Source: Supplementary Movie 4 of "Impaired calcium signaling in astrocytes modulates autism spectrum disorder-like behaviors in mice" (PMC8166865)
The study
The authors use mice lacking IP3R2, a receptor that releases calcium from intracellular stores in astrocytes, and test what astrocyte signalling does in the medial prefrontal cortex (mPFC) and in behaviour.

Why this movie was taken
It is one of four matching movies (wild type or IP3R2 knockout, each given plain ACSF or CNO). This one is the knockout given CNO. It shows an acute mPFC slice from an adult male mouse, by two-photon microscopy (920 nm excitation, 25X objective). Astrocytes express hM3Dq, a Gq-coupled receptor switched on by CNO, and ATP1.0, a GFP-based sensor on the cells that brightens when ATP outside the cell rises. CNO (10 mM) is puffed for 200 ms from a glass pipette beside the target astrocyte. Single panel, sensor signal shown as bright pixels on black. Imaging was at 0.129 s per frame, recorded from 60 s before to 60 s after application; how the file's 151 frames map onto this, and the puff frame, are not stated. No clock or scale bar is visible in the frames supplied.

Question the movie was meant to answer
Does the ATP sensor signal around hM3Dq-expressing astrocytes lacking IP3R2 change when CNO is applied, and if so when and where?

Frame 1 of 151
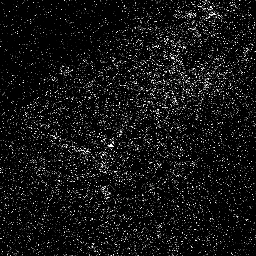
Astrocytes in this prefrontal slice carry an artificial switch, hM3Dq, while ATP1.0 on cell surfaces reports the ATP reaching them from outside. In wild-type astrocytes, Gq-coupled receptors activate phospholipase C, which makes IP3; IP3 opens IP3R2 on the endoplasmic reticulum, and the calcium released is thought to promote ATP release. Extracellular ATP then acts on purinergic receptors of neighbouring glia and neurons until ectonucleotidases break it down, partly to adenosine, which has its own receptors. In these knockout cells CNO should still engage hM3Dq and raise IP3, but the main store-release channel is missing. The puff therefore asks how far ATP release depends on IP3R2, or whether other IP3 receptors, calcium entry or calcium-independent routes can sustain it.

The tissue now looks to be at rest, presumably before CNO, with low extracellular ATP. The sensor gives only sparse, grainy signal, somewhat denser in one broad territory, with a short linear streak that is probably a process or vessel-associated endfoot and one compact bright spot nearby. These patches could reflect more sensor or local resting ATP; a single frame cannot separate them. No whole astrocyte stands out, and most isolated specks are probably photon noise, so a real response must persist across neighbouring pixels and frames.

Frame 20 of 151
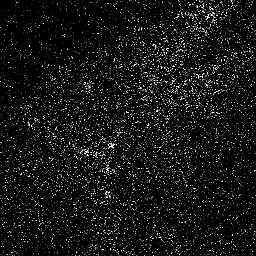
ATP outside these knockout cells appears to hold steady, with no sensor rise that builds, spreads or lasts beyond frame-to-frame flicker. In living tissue a low resting level generally reflects slow release balanced by ectonucleotidase breakdown, though an uncalibrated sensor cannot show that balance here. The streak and bright spot noted earlier now look like parts of one branched structure, since fine arms repeatedly converge near the spot and a patch keeps returning below it. This is probably an astrocyte with its main processes, or endfeet along a branching vessel. Because it stays in place, it more likely marks sensor-rich membrane than a burst of ATP, which should spread and fade.

The streak is less continuous in the latest frame and a faint patch lies above it, but neither is sustained enough to count as a change in ATP. With the puff time unknown, this steadiness is probably baseline and does not yet test the need for IP3R2.

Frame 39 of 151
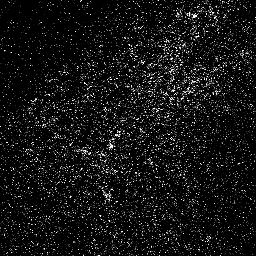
The tissue around these IP3R2-lacking astrocytes still shows no detectable rise in extracellular ATP. No patch of sensor signal grows over successive frames or spreads into neighbouring tissue, and the faint patch noted earlier above the branched structure has not persisted, so it was probably flicker. If CNO has not yet arrived, this is simply more baseline; if it has, the knockout cells have not answered detectably so far.

The branched structure keeps its shape, with a short arm beyond the bright spot, another to the side and a patch below all recurring in place. The arm's temporary loss was therefore probably photon noise, which favours fixed sensor-bearing membrane over ATP release. The denser territory also stays put and is split by a persistently dim channel that narrows into it from the edge of the field. Its length argues against a single cell body; an unlabelled vessel, or the puff pipette lying over or in the tissue, is more likely. The rest of the pattern suggests uneven sensor expression across fine processes, although a steady local difference in ATP cannot be excluded.

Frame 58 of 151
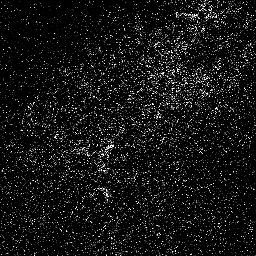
Extracellular ATP around these IP3R2-lacking astrocytes remains without a detectable rise: no sensor increase builds over several frames or travels outward from a source. The branched structure keeps its junction, arms and separate lower patch. Its arm toward the denser territory is weak now but was clear shortly before, so this looks like noise in a dim, fixed membrane rather than falling ATP. A second thin streak, at the far edge of the dense territory, also recurs in place and is probably another sensor-rich process or endfoot.

If the file samples the full 120 s evenly, its 151 frames would place the puff near frame 76, making this still baseline; that mapping is a guess. Such a quiet baseline would be useful, since ATP from spontaneous release or slice damage often appears on this type of sensor as local flashes, and none is detectable here. It cannot yet show whether hM3Dq signalling needs IP3R2 to release ATP.

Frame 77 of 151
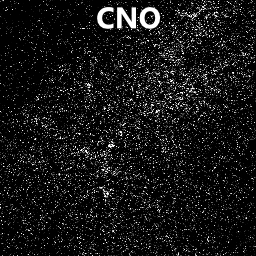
The astrocytes have now entered the test: the CNO label appears, so the puff is probably being triggered, yet ATP outside these IP3R2-lacking cells shows no detectable rise. The branched structure, its lower patch and the dense territory stay in place with only their usual flicker, and no sensor signal spreads from any source. Nothing in the tissue has shifted either, so the pressure pulse may be very gentle or may not have reached these cells yet; the label alone does not show that hM3Dq has met CNO.

The label first appears in this frame, so the preceding frames were indeed baseline, and its place near the middle of the file fits an evenly sampled 120 s record at roughly 0.8 s per frame. CNO must still reach the cells, and Gq-driven IP3 production and any ATP release typically take seconds more, so this early silence cannot yet be credited to the loss of IP3R2.

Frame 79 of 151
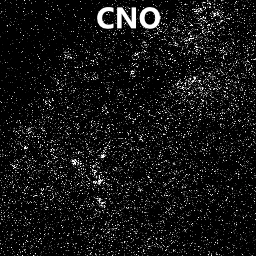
The slice itself has just moved, probably under the pressure of the CNO puff, so this is displacement rather than ATP release. Within one frame, or about 0.8 s, the branched structure's bright spot, side arm and lower patch all shift together by about 5% of the field's width, keeping roughly their spacing, whereas released ATP would spread outward from a source. They move directly away from the dim channel in the dense territory, and a wide dim area opens just beyond its inner end. That geometry suggests the jet came along the channel, which would make the channel more likely to mark the pipette than a vessel.

The sensor signal over the field falls by about 10%, and new small patches appear toward the sparsely labelled side. Tissue has therefore probably moved in depth too, or been pushed apart, so neither the sharper arms nor the dimming can be read as local ATP changes. hM3Dq may only now be meeting CNO, so IP3R2 dependence remains untested. A real response would need to build after the tissue settles.

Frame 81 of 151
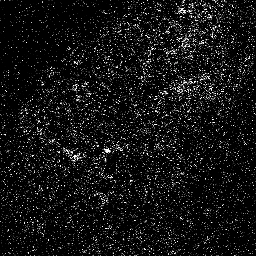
The slice is now recoiling after the puff, and no ATP rise can yet be separated from that movement. The branched structure's bright spot, side arm and lower patch move back toward where they started, more in the first step than in the second. By now they have recovered a little over half of the initial shift, as expected if soft tissue relaxes after a brief push. The wide dim area in the dense territory refills over the same two steps but is still short of its baseline.

That refilling could pass for ATP release, but it restores a territory seen at baseline and keeps pace with the recoil. The part of the territory on the far side of the dim channel is now about a third brighter than before the puff, while the part on the near side is still dimmer, so labelled tissue has probably been redistributed; a small ATP contribution cannot be excluded. The link between spot and lower patch weakens while patches on the sparsely labelled side rearrange, so the optical section is probably still changing.

With the label gone, the puff has probably been in contact with hM3Dq for only about 2 s, so IP3R2 dependence remains open. ATP release would have to raise signal once the tissue is still.

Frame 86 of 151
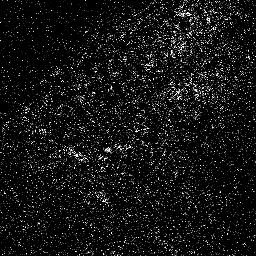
The slice has now largely settled, so the sensor can again be read for ATP, and it shows no sustained rise around these IP3R2-lacking astrocytes that builds from one frame to the next. The bright spot, side patch and lower patch nearly hold their positions, which means the push from the puff is almost spent, but they stop short of their starting places by about 2% of the field's width. The section has changed with them: the arm beyond the bright spot now runs in a new direction, and the link to the lower patch is faint. In the dense territory the far side of the dim channel stays brighter than before the puff and the near side dimmer, while overall signal is back at baseline. That balance is what redistributed sensor-bearing membrane would give, rather than released ATP.

On the assumed timing, hM3Dq has probably met CNO for several seconds. In the matching wild-type CNO movie, sensor signal beside the dim wedge roughly doubles by this stage, and nothing comparable is seen here. The silence is therefore starting to be informative and fits a need for IP3R2, but a slow or small release could still be missed, and this movie alone cannot show that CNO engaged the receptor.

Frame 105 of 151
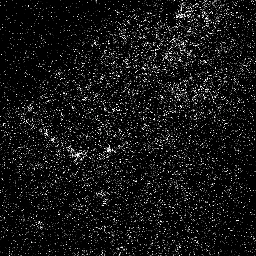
ATP outside these IP3R2-lacking astrocytes still shows no large sustained rise, although on the assumed timing about 20 s have passed since the puff. Grains in the dense territory regroup without a focus growing or spreading. The bright spot and lower patch stay in place, so the slice has remained settled apart from a slow final creep. One small patch toward the sparsely labelled side, beside a dim round profile, averages about a fifth above its baseline over the last ten frames, but so weak a gain could reflect that creep.

The streak now continues outward as a chain of spots. The brightest outer spot is about twice as strong as before the puff and holds that level, so a long process or vessel-associated endfoot has probably come into focus; a travelling ATP wave should have moved and faded.

In the matching wild-type CNO movie, sensor signal beside the dim wedge is more than three times baseline by this time, so the sensor can report such a response in that slice. The earlier tissue movement suggests that the puff was delivered here too. The contrast fits hM3Dq raising IP3 without enough store calcium release to drive strong ATP output. Other work finds calcium signals in IP3R2-null astrocyte processes (PMC4829431), so weaker release remains possible.

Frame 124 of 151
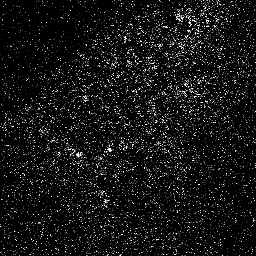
Most of the tissue around these IP3R2-lacking astrocytes stays without a detectable ATP rise, now nearly 40 s after the puff on the assumed timing. Grains in the dense territory regroup around its dim channel without a focus growing there, while the bright spot and lower patch hold their places. The outward chain of spots keeps its curved path at the same average strength, supporting a fixed process or vessel-associated endfoot rather than travelling ATP.

The exception is the small patch beside the dim round profile, toward the sparsely labelled side. Its signal has stayed roughly 15–25% above baseline through this interval, more than it ever varied before the puff. A small local ATP rise would do this, but so would sensor-bearing membrane drifting slowly into focus after the push.

ATP1.0 detects ADP as well as ATP (PMC10830686), so the first step of ATP breakdown alone would not hide release. The weak, local change contrasts with the strong wild-type CNO response and fits hM3Dq signalling stalling between IP3 and calcium release. However, nothing here measures the cells' calcium or shows that the receptor was activated in this slice, so weak release or poor activation remains possible.

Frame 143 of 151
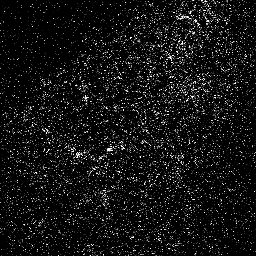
Sensor signal is now building at one small site around these IP3R2-lacking astrocytes, although most of the tissue shows no ATP rise about 53 s after the puff on the assumed timing. The patch beside the dim round profile, toward the sparsely labelled side, has climbed from about a quarter to nearly half above baseline and has widened. The in-plane creep of the slice has ended, so sideways movement does not explain it. Late, local ATP release is possible; slow refocusing of sensor-bearing membrane is the main alternative. In other work many spontaneous ATP1.0 events around astrocytes did not depend on calcium (PMC10830686), so such release need not involve IP3R2 or CNO.

Elsewhere the brightest points of the branched structure hold their places, and the dense territory keeps its broad outline without a growing focus. Its far side fades slowly back toward its level before the puff, as expected of relaxing tissue. The field as a whole shows no clear dimming, so bleaching is unlikely to have hidden a large rise.

A 200 ms puff should by now be diluting by diffusion, so hM3Dq drive is probably weakening. The absence of a broad, early response is consistent with strong ATP output needing IP3R2, but receptor activation remains untested here.

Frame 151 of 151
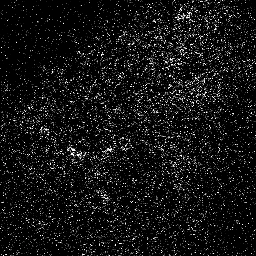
The IP3R2-lacking astrocytes reach the end of the record, about a minute after the puff on the assumed timing, with one small site of rising sensor signal and no broad ATP rise. The patch beside the dim round profile is now about half above its baseline, still climbing, and reaches over roughly a tenth of the field's width. Growth from a fixed centre is how local ATP release could look, but a slow change of depth after the push could also bring this membrane into focus. The neighbouring territory mostly drifts back toward its state before the puff, whereas this patch moves away from it, so simple relaxation does not account for it well.

The bright spot, side patch and lower patch of the branched structure stay in place and vary only as they do between neighbouring frames.

The few seconds when the tissue moved remain a blind spot for brief early release; a large, lasting one should have remained visible after settling. The likeliest reading is that IP3 made downstream of hM3Dq found too little store-release capacity to drive a strong, early ATP output, so most neighbouring cells would receive little added purinergic signal. The wild-type CNO movie, with an early rise to more than three times baseline, supports that reading, but one slice of each kind cannot prove it.

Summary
In wild-type astrocytes, CNO acting on hM3Dq should raise IP3, which opens IP3R2 and frees stored calcium; that calcium is thought to promote ATP release, which ATP1.0 reports outside the cell. These astrocytes lack IP3R2. Assuming an even 120 s record (about 0.8 s per frame), extracellular ATP stayed without detectable flashes or trends for the first 60 s, while a branched structure and a dense territory marked fixed sensor-bearing membrane. The CNO label appeared at about 61 s (frame 77). At about 62 s (frame 79) the tissue jumped by about 5% of the field's width, away from a dim channel that may mark the pipette, and field signal fell by about 10%. It then recoiled and had largely settled by 68 s (frame 86), but stopped about 2% of the field's width from its start, in a changed optical section. Field signal returned to baseline and did not exceed it. One small patch beside a dim round profile, toward the sparsely labelled side, was the exception: it was about a quarter above baseline by frame 124 and about half by the end, while widening. The pathway probably stalled between IP3 and calcium release, but neither step was visible.

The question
CNO produced no broad or early ATP signal around these knockout astrocytes. Frames 1 to 76 give the baseline, and frames 86 to 151 show no large rise in the territory or branched structure over roughly 50 s. In the wild-type CNO movie the site beside a similar dim wedge doubled within about 6 s of its tissue movement, passed three times baseline by about 20 s and stayed high, so the contrast supports a need for IP3R2. In the knockout ACSF movie no region changed by more than about a tenth once the puff was over. Three limits remain. Frames 79 to 81 are unreadable for ATP because the tissue was moving. The lasting change of section weakens comparison with baseline: in the wild-type ACSF movie, too, the tissue was displaced and one site then settled 50–60% above baseline without CNO. And the late patch may be a small, local ATP rise. This movie cannot show that CNO activated hM3Dq or that the sensor could respond in this slice.

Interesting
First, the late patch. Its slow growth from a fixed place, tens of seconds after the puff, could be calcium-independent ATP release, a delayed response to CNO or to the push, or membrane coming into focus. In other work most spontaneous ATP1.0 events were calcium-independent (PMC10830686). I am confident that the signal rose, but have low confidence that it is ATP. An ATP-insensitive sensor mutant or a reference dye would separate the two.

Second, the side patch and the outer chain of spots became brighter as the tissue moved and then held that level. Such a step with the movement points to refocusing rather than ATP, with moderate confidence. Repeating the puff while imaging a thin stack of depths would test this.

Third, the push produced no broad, lasting ATP rise. In other work, mechanical stress makes cultured astrocytes release ATP (PMC10830686); here the push may have been too weak, or release too brief or dependent on IP3R2. Confidence is low. Graded ACSF puffs in both genotypes, corrected for movement, would test this.

